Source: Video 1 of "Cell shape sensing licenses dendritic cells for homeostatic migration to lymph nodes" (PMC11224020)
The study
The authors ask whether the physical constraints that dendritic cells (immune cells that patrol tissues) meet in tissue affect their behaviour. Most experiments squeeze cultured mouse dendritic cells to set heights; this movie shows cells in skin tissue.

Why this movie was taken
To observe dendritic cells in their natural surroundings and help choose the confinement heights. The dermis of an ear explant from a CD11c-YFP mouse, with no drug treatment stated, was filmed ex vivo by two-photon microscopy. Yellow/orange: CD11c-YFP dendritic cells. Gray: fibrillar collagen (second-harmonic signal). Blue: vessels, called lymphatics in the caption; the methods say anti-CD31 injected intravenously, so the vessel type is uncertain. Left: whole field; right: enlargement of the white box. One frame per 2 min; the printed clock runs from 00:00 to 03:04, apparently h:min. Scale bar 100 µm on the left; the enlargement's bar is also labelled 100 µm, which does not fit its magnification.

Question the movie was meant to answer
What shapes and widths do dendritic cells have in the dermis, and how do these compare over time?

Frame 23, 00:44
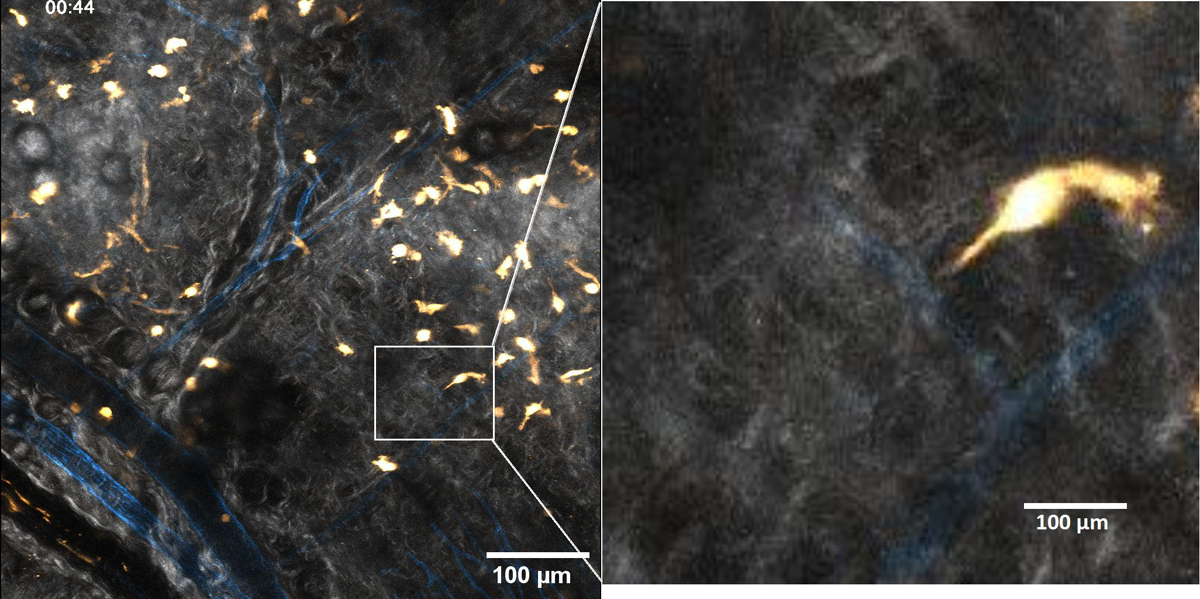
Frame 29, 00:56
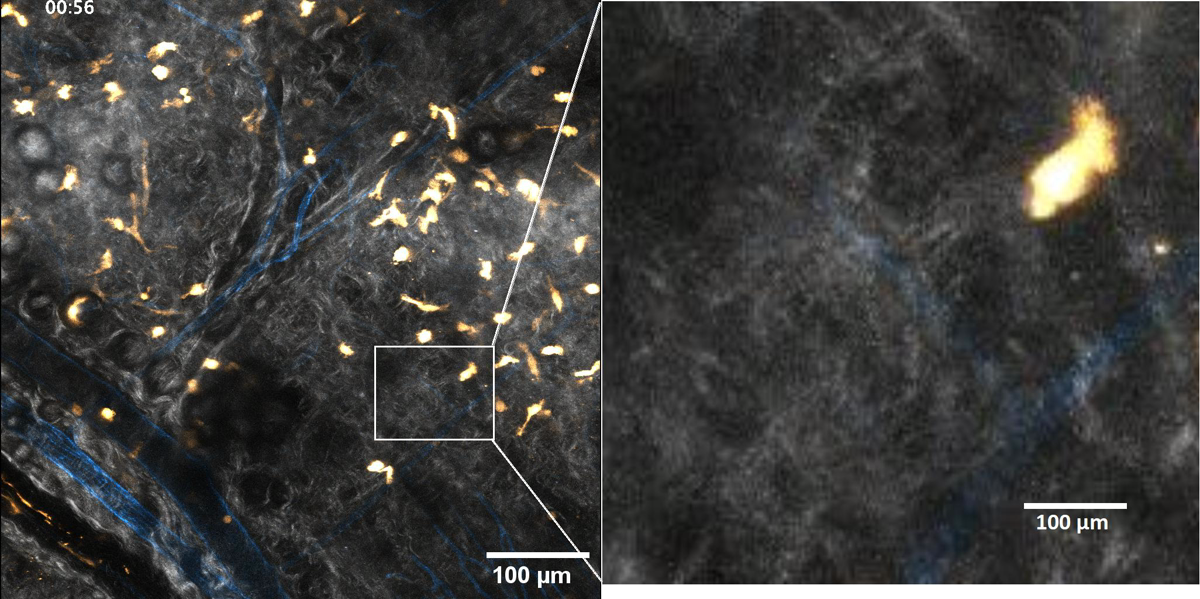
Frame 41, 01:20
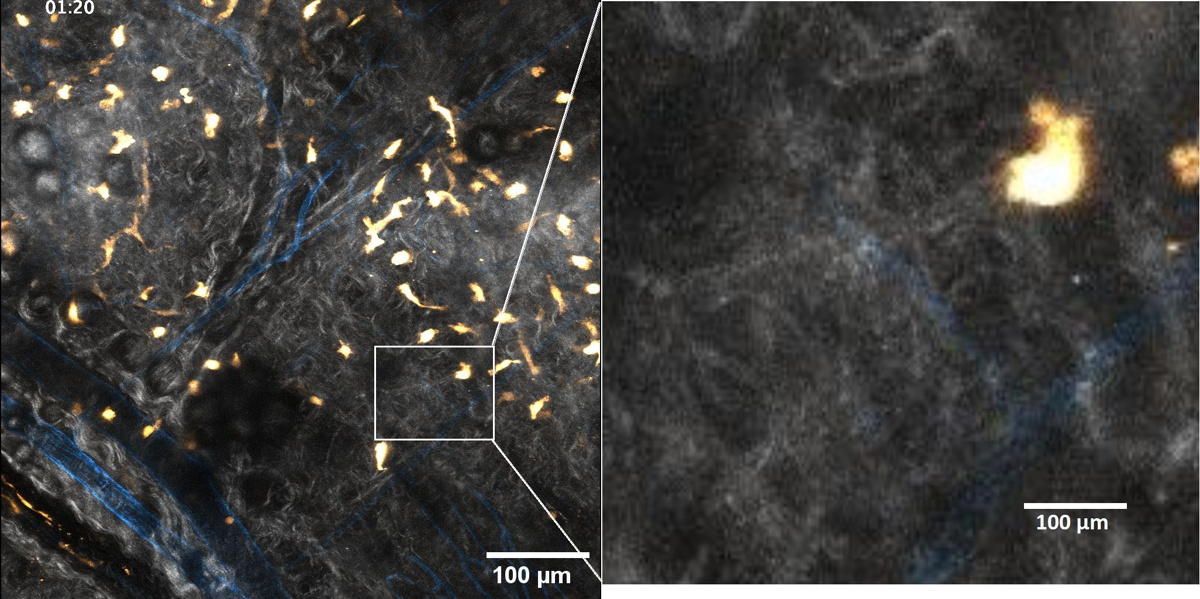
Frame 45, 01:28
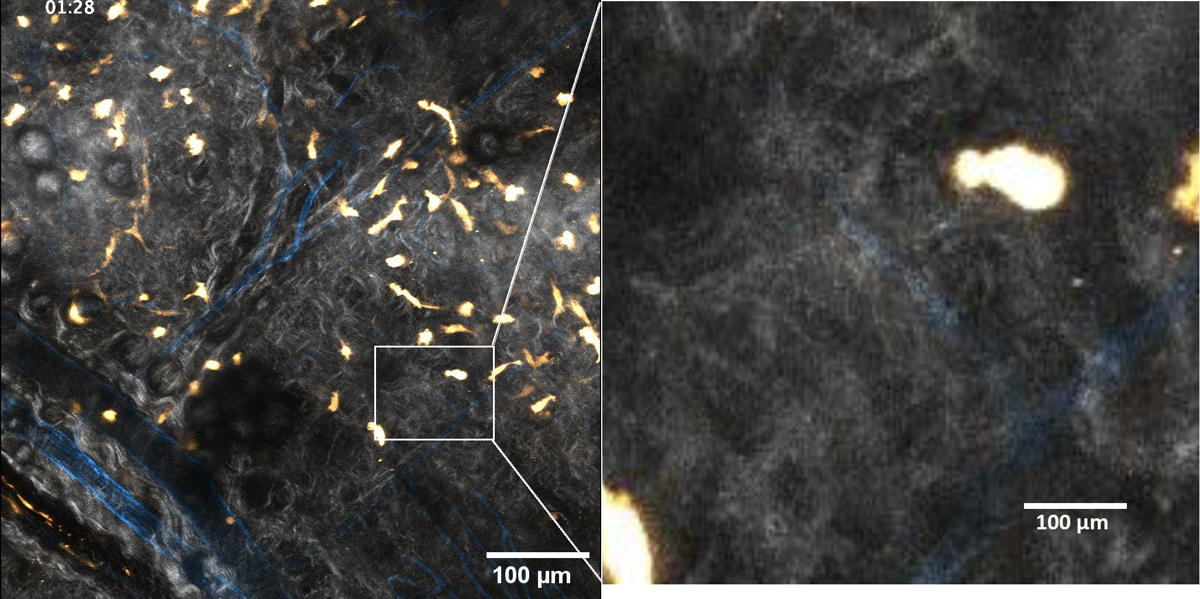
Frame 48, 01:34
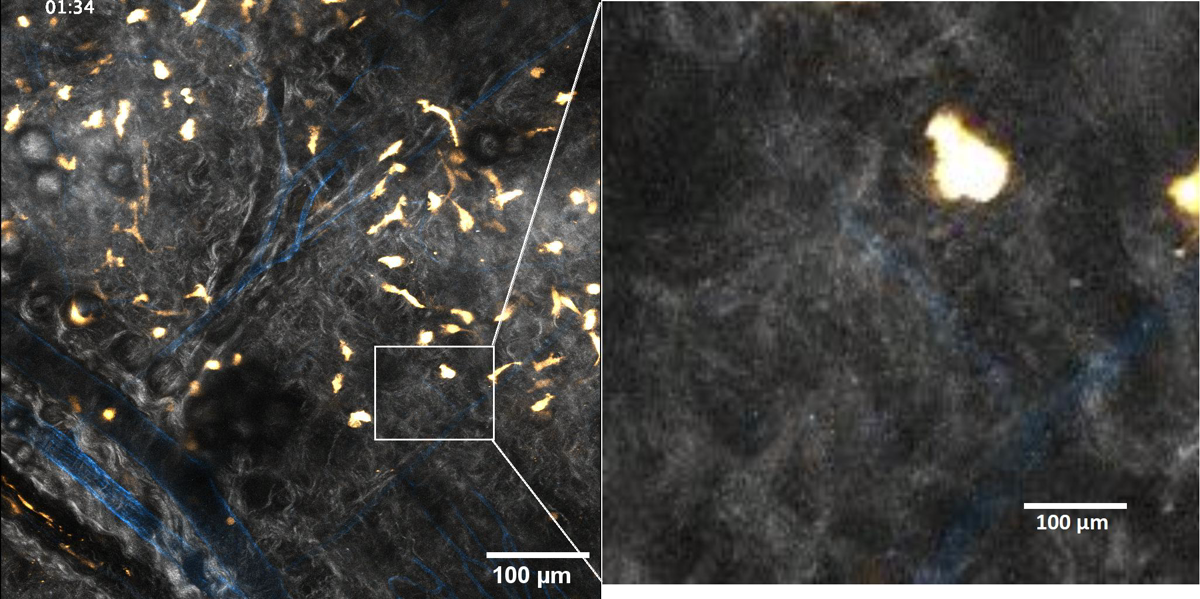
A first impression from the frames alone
Cells skirt the same collagen-poor patch and are not seen crossing it. Seen: the boxed cell's arm arcs around this dark area at 00:42-00:44, and the cell then probes for about 24 min beside it (00:56-01:20). Over an hour later the entering cell advances to its edge, stays no wider, compacts there (02:22-02:34) and leaves without crossing. Established: the absence of second-harmonic signal means no fibrillar collagen, not empty space; adipocytes, gland, lymphatic lumen or basement membrane could fill it. Inference: the patch may be an obstacle whose rim forces turns, pauses and encounters. If so, the tightest constraint here need not be dense collagen.

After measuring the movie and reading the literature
No firm sign that cells avoid one patch
Two immune cells in mouse skin did not pass through the middle of one small collagen-poor spot, but they covered its upper end, the spot changed shape during the movie, and across the same field collagen-poor spots with cells nearby were skipped no more often than other spots, so an obstacle is not shown.

Dendritic cells crawl through dermis between collagen fibres. The first reader saw two go round one collagen-poor patch and proposed an obstacle whose rim makes cells turn and pause. The tests that could settle this, a z-stack and stains for what fills the patch, cannot be run here.

What is seen: a dark area beside a persistent bright dot. The boxed cell's arm arcs above it at 00:42-00:46 and the cell then stays beside it. Neither of the two cells passes through a core of about 65 square micrometres.

What does not hold: it is not one stable patch. Collagen signal around the dot rises from 0.85 to 1.08 of the panel median; only the north-east part stays dark. Texture correlation with frame 23 falls to 0.06 by frame 78. Focal drift is the likely, inferred cause. Nor are cells outside it: up to 12% of the early outline and 32% of the middle outline are covered. The later 'compaction' is unmeasurable, because the entering cell's mask merges with a neighbour's.

Is non-crossing unusual? A plain shifted-mask test said no, with about 60% of placements never entered, but most had no cell nearby. Requiring similar visits at the rim, the empty core becomes uncommon, P about 0.05, and the early outline's peak coverage is low too, P 0.02-0.05. This counts against my reading. However, the patch was picked by eye, and the core outline was partly shaped by where the cell hid the collagen. Outlines from frames when the boxed cell had mostly left give P 0.15-0.40. In the left field, 11-19% of core-sized, similarly visited sites are never entered.

The most direct test asks whether darkness matters. Among visited core-sized sites, dark ones are skipped in 17.5% and others in 15.3%; the interval for the difference spans zero (-4.0 to +9.9 points). Without large dark structures it is 12.2% against 14.6%. Cells lie on the darkest fifth of collagen signal about as often as nearby-shifted copies, 0.170 against 0.177, although slightly below in 13 of 16 frames. With large structures included a deficit is detected.

The enlargement is stretched about 5-fold in x and 6.2-fold in y, which distorts arcs and widths.

The paper uses the movie for cell diameters and Fig. 1a shows another sequence. The nearest work opened shows dendritic cells passing engineered pillars.

Conclusion: one patch and two cells do not establish an obstacle; a small one is not excluded. Chance and a changing section are the better account.

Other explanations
1. Small real obstacle at the core or NE part. FOR: core empty, P about 0.05 with matched visits; NE stays dark. AGAINST: selected by eye; result depends on the outline (P 0.02-0.40); no general effect of dark sites. About 8%.
2. Patch lies at another depth, or is a weak-signal area unrelated to the cells' plane. FOR: SHG decorrelation. AGAINST: the dot persists in all frames; no depth data. About 12%.
3. DCs in this field avoid collagen-poor matrix generally. FOR: 0.118 vs 0.171 with wide shifts; a small deficit remains in 13/16 frames with the 15-px shift. AGAINST: 0.170 vs 0.177 locally; 17.5% vs 15.3% skipped, CI spans zero. About 2%.

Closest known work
Nearest opened: PMC7265309 (passages): DCs in pillar mazes and ear sheets; protrusions explore and passage of the microtubule-organising centre past an obstacle decides the path. Same: DCs going round obstacles. Different: engineered pillars, no collagen-poor patch in skin.
PMC12307229 (passages opened): leukocytes choose larger pores and push paths open with central actin. Different: no dermal obstacle in the passages read.
PMC7393769 (passages opened): T cells in inflamed ear dermis, 3D distance to SHG and fibronectin fibres compared with random positions. Different: T cells, inflammation, z-stacks.
PMC7217284 (Renkawitz 2019): not opened, only cited in a check.
Left as new: nothing established.

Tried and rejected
My first null (about 60% of placements never entered) was rejected as decisive because it did not require a cell nearby; the visit-matched null is stricter and partly goes against me. The four-window core was partly circular and was re-tested. Registering the enlargement on SHG texture failed in late frames, so the dot was used. Apparent field-wide avoidance of dark SHG did not hold with local shifts and large structures excluded. A large dark gland-like mass had zero occupancy, yet 10% of random discs were equally empty, so a single-site test is weak. A check (missing module) and a check (no output) gave nothing.

